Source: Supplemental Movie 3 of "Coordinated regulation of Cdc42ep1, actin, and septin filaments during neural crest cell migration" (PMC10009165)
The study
The authors knock down Septin7, Cdc42ep1 or both in frog (Xenopus laevis) embryos and test what septin filaments and Cdc42ep1 do in neural crest cell migration.

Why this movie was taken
It is the control for the cell-tracking experiments, to be compared with explants receiving knockdown morpholinos. Cranial neural crest tissue was dissected from an embryo and cultured on fibronectin. Nuclei carry H2b-EGFP (green). Cells were detected and tracked with the TrackMate plugin in Fiji; the magenta circles appear to be the detected nuclei and the coloured lines their tracks (the meaning of the line colours is not stated). Single panel, spinning disc confocal, one frame every 5 min; the supplement says 4 hours, but the printed clock runs from 0 to 205 min. Printed scale bar 50 µm.

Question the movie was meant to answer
How do control neural crest cells in an explant move over time, in speed, persistence and direction?

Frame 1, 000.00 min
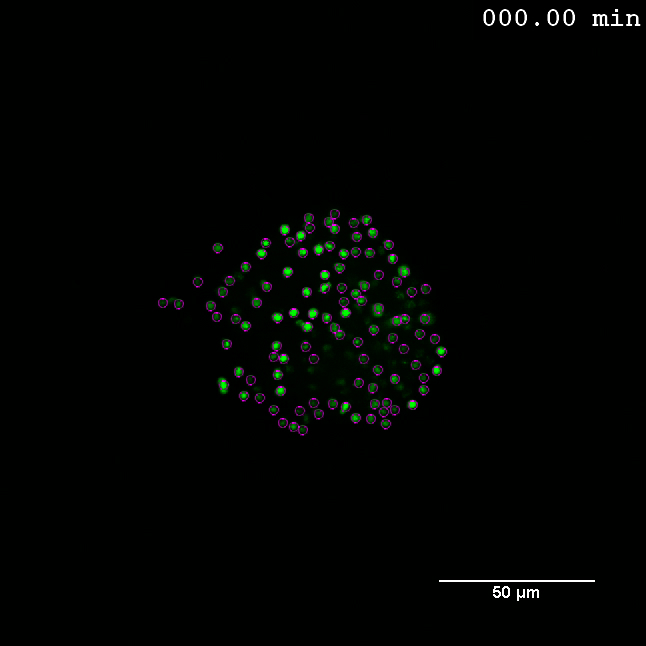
Cranial neural crest cells are a migratory population that leaves the dorsal neural tube border and, in the frog head, travels in streams to build cartilage and other facial tissues. Placed on fibronectin, they grip the matrix through integrins, extend actin-driven protrusions and pull forward by adhesion turnover and actomyosin contraction. Work in other explants shows that contact inhibition of locomotion makes colliding cells repolarise away from each other, so edge cells protrude into free space and the cluster spreads, while N-cadherin contacts and mutual attraction through C3a hold it together. Septins and Cdc42ep1, a Cdc42 effector, probably shape this cytoskeleton; these presumably unperturbed cells set the baseline speed, persistence and direction.

At the start, the explant is still a compact, rounded group of roughly a hundred detected nuclei, but a few cells on one flank already sit apart, so spreading has probably begun there. Faint, blurred nuclei inside suggest that cells are stacked in more than one layer. H2b-EGFP brightness varies, probably through unequal inheritance of injected mRNA and differing depth. H2b marks chromatin only, so protrusions and contacts must be inferred. Nuclei measure only about 3 µm by the printed bar, implausibly small for these cells, so absolute speeds need caution.

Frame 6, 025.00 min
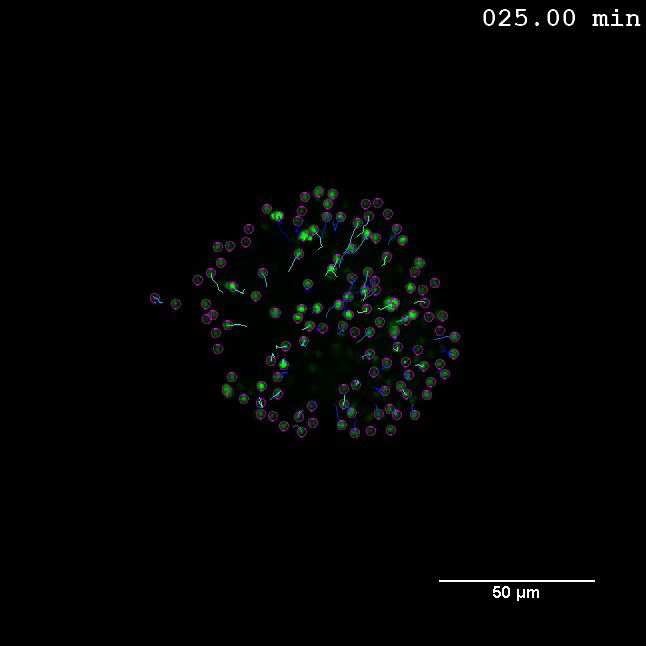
The explant is spreading as a loosely coherent sheet, unevenly around its rim. One flank has advanced by about two nuclear diameters and the flank beside it by about one, while the opposite edge has barely moved. Most rim tracks are short and point outward, which fits contact inhibition biasing protrusion toward free fibronectin, although protrusions and contacts are not visible here. The flank where cells already stood apart is not leading: its outliers mostly hold their positions while cells behind move up toward them, so my suggestion that spreading began there gets little support.

Interior cells also move, many toward the advancing flank. Probably they fill space opened ahead, as neighbours linked by cadherins would, while detected nuclei thin out in the lower centre and blurred, out-of-focus ones remain there. The longest interior tracks appear by 10 min and partly overlap; in this crowding, some may be linking errors, so they are weak evidence for fast cells.

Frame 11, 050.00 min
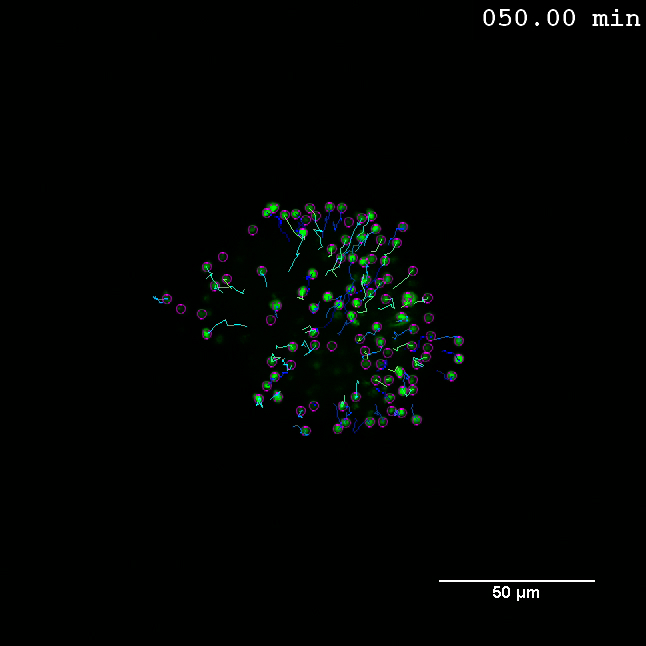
The explant stays cohesive, but its rim suddenly gives way. Between 25 and 30 min the advancing flank and the side facing away from the outliers withdraw by three to four nuclear diameters, and by 35 min many nuclei along the lower outlier side are lost too. The diffuse glow that fills the tissue retreats with the nuclei, a bright pair of rim nuclei is dragged about one diameter inward, and three rim cells stay sharp where they were, stranded beyond the new edge. These neighbours would have blurred if focus alone had changed. Probably adhesions failed along part of the rim and a sheet under tension recoiled. Colliding neural crest cells are known to build tension across their contacts (PMC5988567).

The rim then creeps outward again, regaining about one and a half diameters by 50 min, as expected of cells protruding anew rather than nuclei refocusing in place. Some interior cells behind the advancing flank still travel outward on fairly straight paths, one covering about two diameters. In the lower interior beside the outlier side, tracks bend back with little net gain, where crowding may block a stable front.

The farthest outlier moves back about one diameter, mostly after 40 min. That would fit C3a attraction, but one cell's random turning could explain it.

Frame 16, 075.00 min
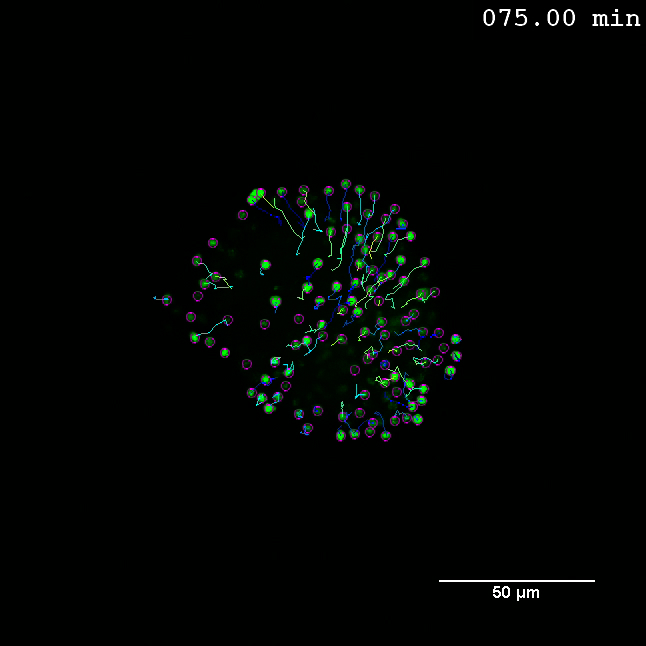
The explant spreads again and wins back the ground lost at its rim. Cells on the strongly advancing flank gain about two nuclear diameters, which brings the front slightly beyond where it stood before it gave way, and several tracks that began well inside now end at the rim on nearly straight, outward paths. This strengthens the case for sustained front-rear polarity. Spacing between rim nuclei widens by more than half, as expected if contact inhibition makes neighbours keep their distance.

The three stranded cells on the side opposite the outliers stay put, while the edge of the tissue behind them advances more than a diameter and closes on them, although many cells there shuffle along bent tracks. Those three cells are therefore not leading the sheet; the sheet is catching up with them. Cells on the outlier side advance about one diameter, but those further in barely move, so nuclei spread apart between them.

Nuclei appear one after another from 55 min along the lower outlier-side stretch emptied earlier, without tracks leading there, while the diffuse glow of the tissue advances over the same stretch. Cells are probably flattening and respreading on fibronectin there and coming into the focal plane as they do. The farthest outlier now holds still, giving no further support for C3a attraction.

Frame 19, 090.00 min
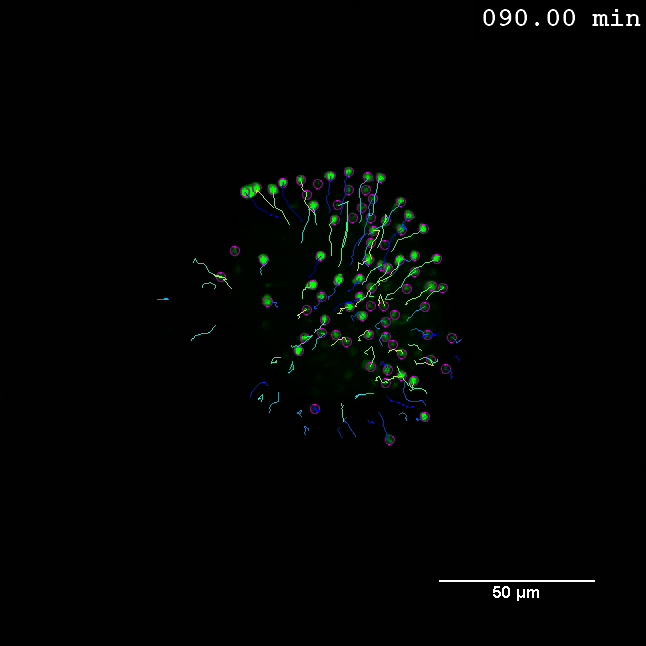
The explant loses its hold on one side while the opposite side keeps migrating. Cells on the strongly advancing flank move outward as a coordinated front, gaining about one nuclear diameter, with cells behind following nearly parallel paths and no visible overtaking at the rim. One interior cell toward the outlier side also shifts outward by about a diameter, while its neighbour barely moves.

Between 85 and 90 min most nuclei around the outlier side and lower rim vanish together, having held position or crept outward until then. The diffuse glow of the tissue vanishes with them, and the lower edge now lies about four diameters further in, while a few single cells remain sharp where the rim had been. In the same step the cells that stay tracked shift about twice as far as in the steps before, toward the leading flank. Loss of adhesion on one side would do this: the released rim recoils, and the still-attached front, no longer opposed, pulls the sheet forward. A focal change would not move the remaining nuclei in one direction, so retraction is likelier, with the missing cells perhaps heaped out of the focal plane.

On the leading flank, one long straight track abruptly hooks sideways to a faint nucleus, probably a linking error that would understate persistence.

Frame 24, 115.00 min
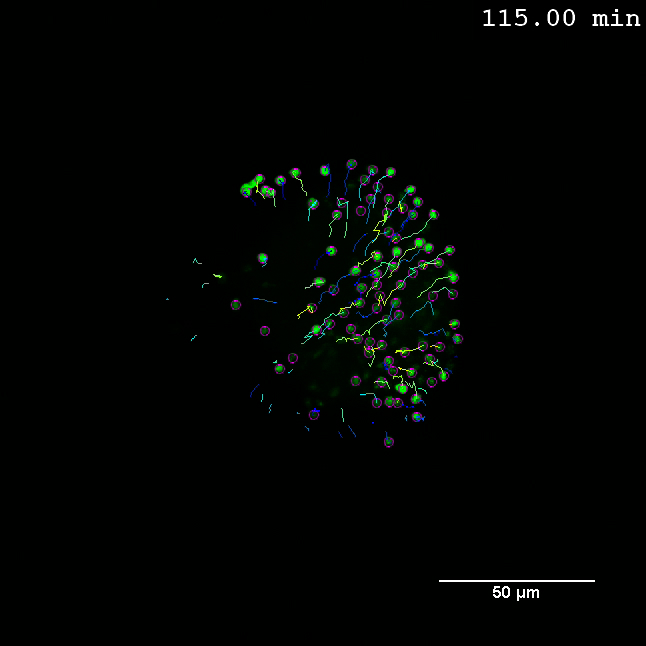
The explant keeps spreading, but its front no longer advances evenly. Along the outer part of the strongly advancing flank, cells gain one to one and a half nuclear diameters on parallel paths. At the front's end nearest the outliers, cells nearly stall, and one neighbouring rim cell slips back almost a diameter after 110 min. Leadership by rim cells is therefore not permanent; local polarity or adhesion may be weakening there, though nuclei alone cannot show which.

Interior cells now also move outward on weaker sides. Two travel about two to two and a half diameters toward the outlier side and lower rim, though the longer path crosses a broken track, and a few on the lower flank move one to two. With lower density around them, they probably have room to hold a front, as contact inhibition would predict.

The ground given up on the outlier side and lower rim is not won back in these 25 min: the lower edge of the tissue stays well inside its former line. The lone cell left beyond it remains sharp and almost still, so it probably kept its own grip on fibronectin when its neighbours let go. One faint outlier-side cell drops out, returns in place at 110 min and drops out again, so it is at the limit of detection rather than lost.

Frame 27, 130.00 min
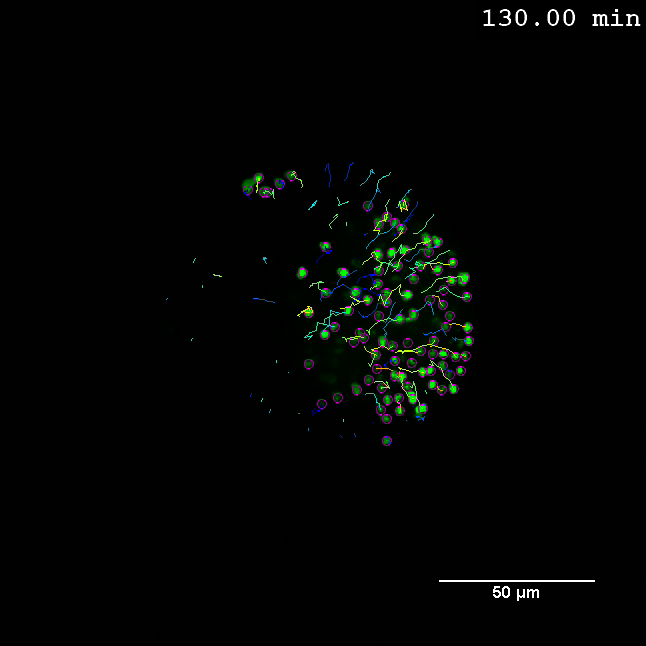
The explant breaks away from its former leading flank while cells on the flank facing away from the outliers push steadily outward. Several tracked rim nuclei there advance about one to one and a half diameters, and a follower extends a long, nearly straight track behind them. The stall noted earlier on that side was therefore temporary. Probably these cells rebuilt a stable Rac- and Cdc42-driven front, though nuclei cannot show the protrusions.

Between 115 and 120 min the upper rim withdraws nearly four diameters and the outlier side about five, and the area of tissue marked by its diffuse glow shrinks by about a quarter. Interior nuclei near those edges change places as well, while those on the lower flank mostly hold still. The stalled cluster beside the lost leaders keeps its position and most of its brightness, which a focal change would not allow, and is left outside the sheet. Retraction of poorly anchored cells is likelier, perhaps aided by contraction at the group's edge: in neural crest groups moving toward a chemoattractant, an actomyosin cable at the rear drives the group forward (PMC7423382). No myosin is labelled here.

Many nuclei then brighten or appear without tracks by 130 min, which may be a change of focus. Abrupt zigzags near the lost rim and a sudden straight jump in the lower interior are probably linking errors, which would distort measured speed and persistence.

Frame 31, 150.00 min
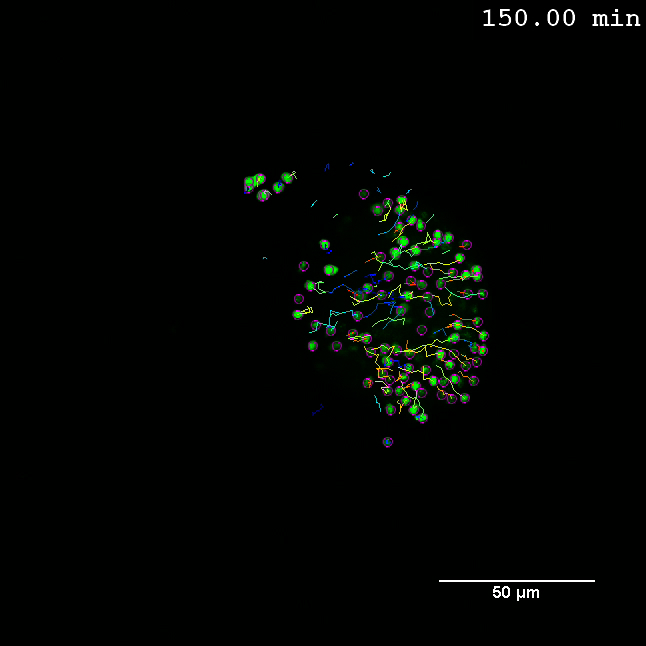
The front facing away from the outliers keeps migrating as a unit: neighbouring rim nuclei gain about one to one and a half nuclear diameters on smooth, nearly parallel tracks, so the restart seen earlier is sustained. A few visible cells toward the outlier side meanwhile move the opposite way, by one to one and a half diameters. Opposed motion rules out stage drift and shows that the smaller sheet left after the retraction is spreading from its new edges, probably because each cell's contacts behind suppress Rac there and leave its outward side free to protrude. Nuclei between these groups become sparser.

Spreading is still uneven. The stalled cluster, now separate from the sheet, brightens but shifts by half a diameter or less, and the lone cell beyond the lower rim stays put. Both were left behind when the rim withdrew, so these cells are anchored yet not advancing. Unstable polarity, or loss of the neighbours that give it direction, may hold them there, although nuclei cannot distinguish these.

Four faint nuclei at the lower outlier-side edge disappear together between 135 and 140 min as the tissue's glow also draws in there, so this edge probably let go as well.

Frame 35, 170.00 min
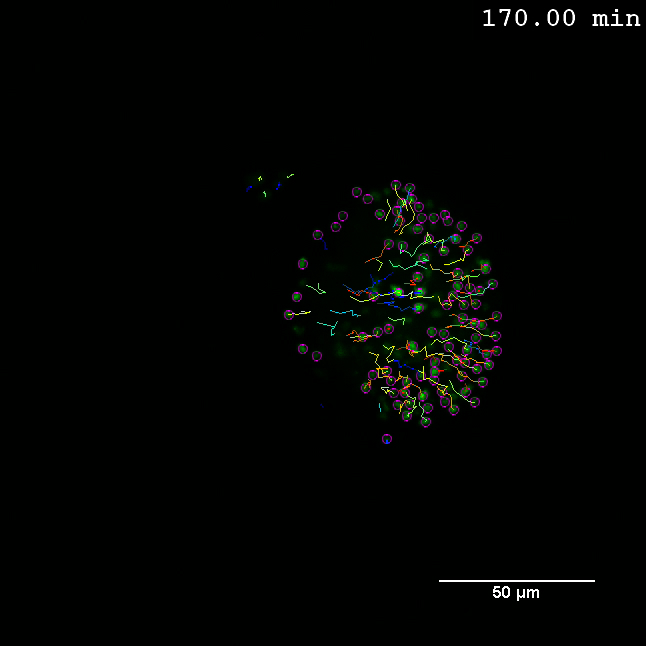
The explant spreads outward again, and now three sides advance at once. Rim cells facing away from the outliers gain about one and a half nuclear diameters on nearly straight, parallel tracks, and a cell at the visible upper rim climbs by a little more. Some rim cells on the outlier side advance about one diameter and a follower behind them about two, while others there barely move. This steadiness probably reflects front-rear polarity held by contact behind and free fibronectin ahead.

Most nuclei dim between 160 and 165 min, and the stalled cluster turns into broad, faint blurs that stay in place. Rim motion continues smoothly through the change, the edge of the tissue does not draw in, and a few central nuclei stay bright, so here a real shift of the focal plane is likelier than death or collapse. This differs from the earlier losses, when the rim withdrew while neighbouring cells stayed sharp. The faint nuclei that then appear along the upper rim lie well inside the former leaders' last positions; they may be leaders that were pulled back or other cells, as their tracks are broken.

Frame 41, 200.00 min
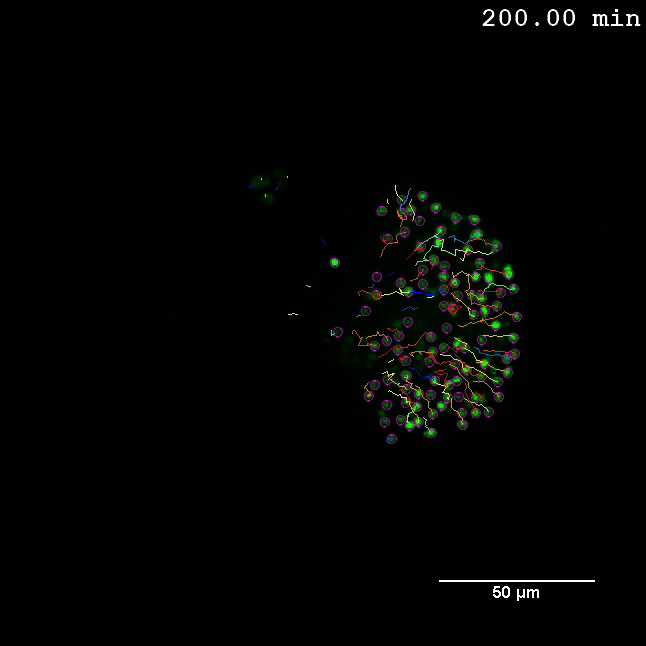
The front facing away from the outliers keeps migrating as a persistent, coordinated unit while the opposite edge is given up again. Rim cells at the front advance about two nuclear diameters in 30 min, close to their earlier pace, and followers extend long, nearly parallel paths behind them. The rim cells fan outward, those on the lower flank heading more downward, as expected if free fibronectin ahead and contact behind keep each cell's front polarised. The lone cell beyond the lower rim still barely moves, so open matrix alone evidently does not sustain migration.

Most outlier-side nuclei vanish together between 170 and 175 min. The tissue's glow draws in by two to three diameters on that side, and the cells that remain tracked shift about twice as far as usual in that step, away from it. Release of a rear edge that had been holding the sheet back would explain both, so the explant probably now moves as a group with a front and a retracting rear. The shortening trails left behind mark lost cells, not reversals. The stalled cluster stays blurred but in place, outside the sheet.

One isolated outlier-side nucleus brightens sharply after 195 min and shifts more than a diameter inward in the same step. It may have been pulled toward the sheet and into focus; chromatin condensation is less likely but cannot be excluded.

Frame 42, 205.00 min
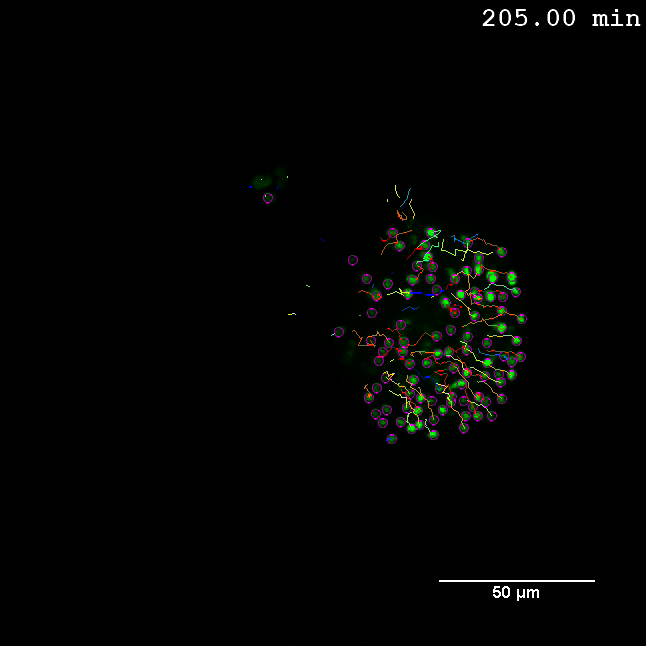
The front facing away from the outliers keeps migrating to the end: its rim cells gain about a third to half a nuclear diameter in 5 min, matching their earlier pace, while several cells on the opposite side barely move. The stranded cluster also stays in place, one faint nucleus being detected again, so stage drift cannot explain the advance.

Most upper-rim nuclei vanish in this single step as the tissue's glow draws in there by about two diameters, so another stretch of rim has probably let go. The sharply brightened outlier-side nucleus is gone from its place, and a faint nucleus is detected almost two diameters further inward. It may be the same cell pulled along; no daughter pair is visible, so division gets no support.

As a control, this explant spreads outward between sudden retractions, then shifts as a group toward the flank that keeps its grip, about ten nuclear diameters since 85 min, and ends covering about its starting area. Contact inhibition combined with cohesion probably underlies the order within the front. Broken tracks and linking errors bias the record toward the attached side, so a knockdown is best compared on continuously tracked cells, with retractions scored separately and distances kept relative given the doubtful scale bar.

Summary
Cranial neural crest cells spread on fibronectin by gripping it through integrins and protruding at a polarised front. In other explants, contact inhibition of locomotion points edge cells outward, while N-cadherin and C3a hold the group together. Here a compact group of about a hundred nuclei (0 min) spreads unevenly, covering nearly a fifth more area by 85 min. The upper flank leads first, gaining about three nuclear diameters by 75 min and two more by 115 min, despite one setback, with interior cells following on nearly parallel paths. Stretches of rim give way suddenly, chiefly at 25 to 35, 85 to 90, 115 to 120 and 170 to 175 min: nuclei and the diffuse glow of the tissue draw in by two to five diameters within single 5-min steps, while a few cells are left behind in place. At 120 min the former leading flank is lost this way. The flank facing away from the outliers advances little between 75 and 115 min, then gains about seven diameters by 205 min. The explant thus ends shifted about ten diameters toward that flank, covering about its starting area. Failed adhesion and recoil of a sheet under tension would explain the retractions; a real focal shift is clear only at 160 to 165 min. Nuclei alone cannot show protrusions, contacts or contraction.

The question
The movie answers it partly. Direction is clearest: cells move outward while their rim is attached, upward at 75 and 115 min and away from the outlier side at 170 and 205 min, when the group as a whole shifts that way. Persistence is high on advancing flanks, where net distance is about three quarters of path length, and lower in the lower outlier-side interior, where tracks bend back. Speed is rough: the late front gains about one nuclear diameter per 14 min, nominally 0.2 µm/min by a scale bar that makes nuclei implausibly small. Retractions break many tracks, so pulled-back cells are mostly missing from them, and linking errors distort others. One control explant cannot show whether knockdown changes any of these measures.

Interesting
1. The rim advances slowly but withdraws about ten times faster, and in at least two retractions the cells that stay tracked jump toward the side still attached. A sheet under tension that loses adhesion would do this; contraction at the edge could add to it, and uneven fibronectin could set where. I am fairly confident of the withdrawal, not its cause. Z-stacks with a membrane label, an adhesion marker and traction measurement would test it, with myosin inhibited in a parallel culture.

2. Followers well behind the rim keep straight paths parallel to the leaders. They may take polarity from neighbours, be pulled along by them, or simply fill space opened ahead. I am fairly confident of the alignment, less so of individual long tracks. A membrane label and Rac biosensor, with N-cadherin blocked or leaders ablated, could separate these.

3. The lone lower cell and the stalled cluster were once part of the rim and stay put after it withdraws. Firm adhesion, damage, unstable polarity or loss of contact could explain why they neither follow nor advance. I am confident that they were left behind, not why. Adhesion and viability markers, plus replating such cells with neighbours, would help.

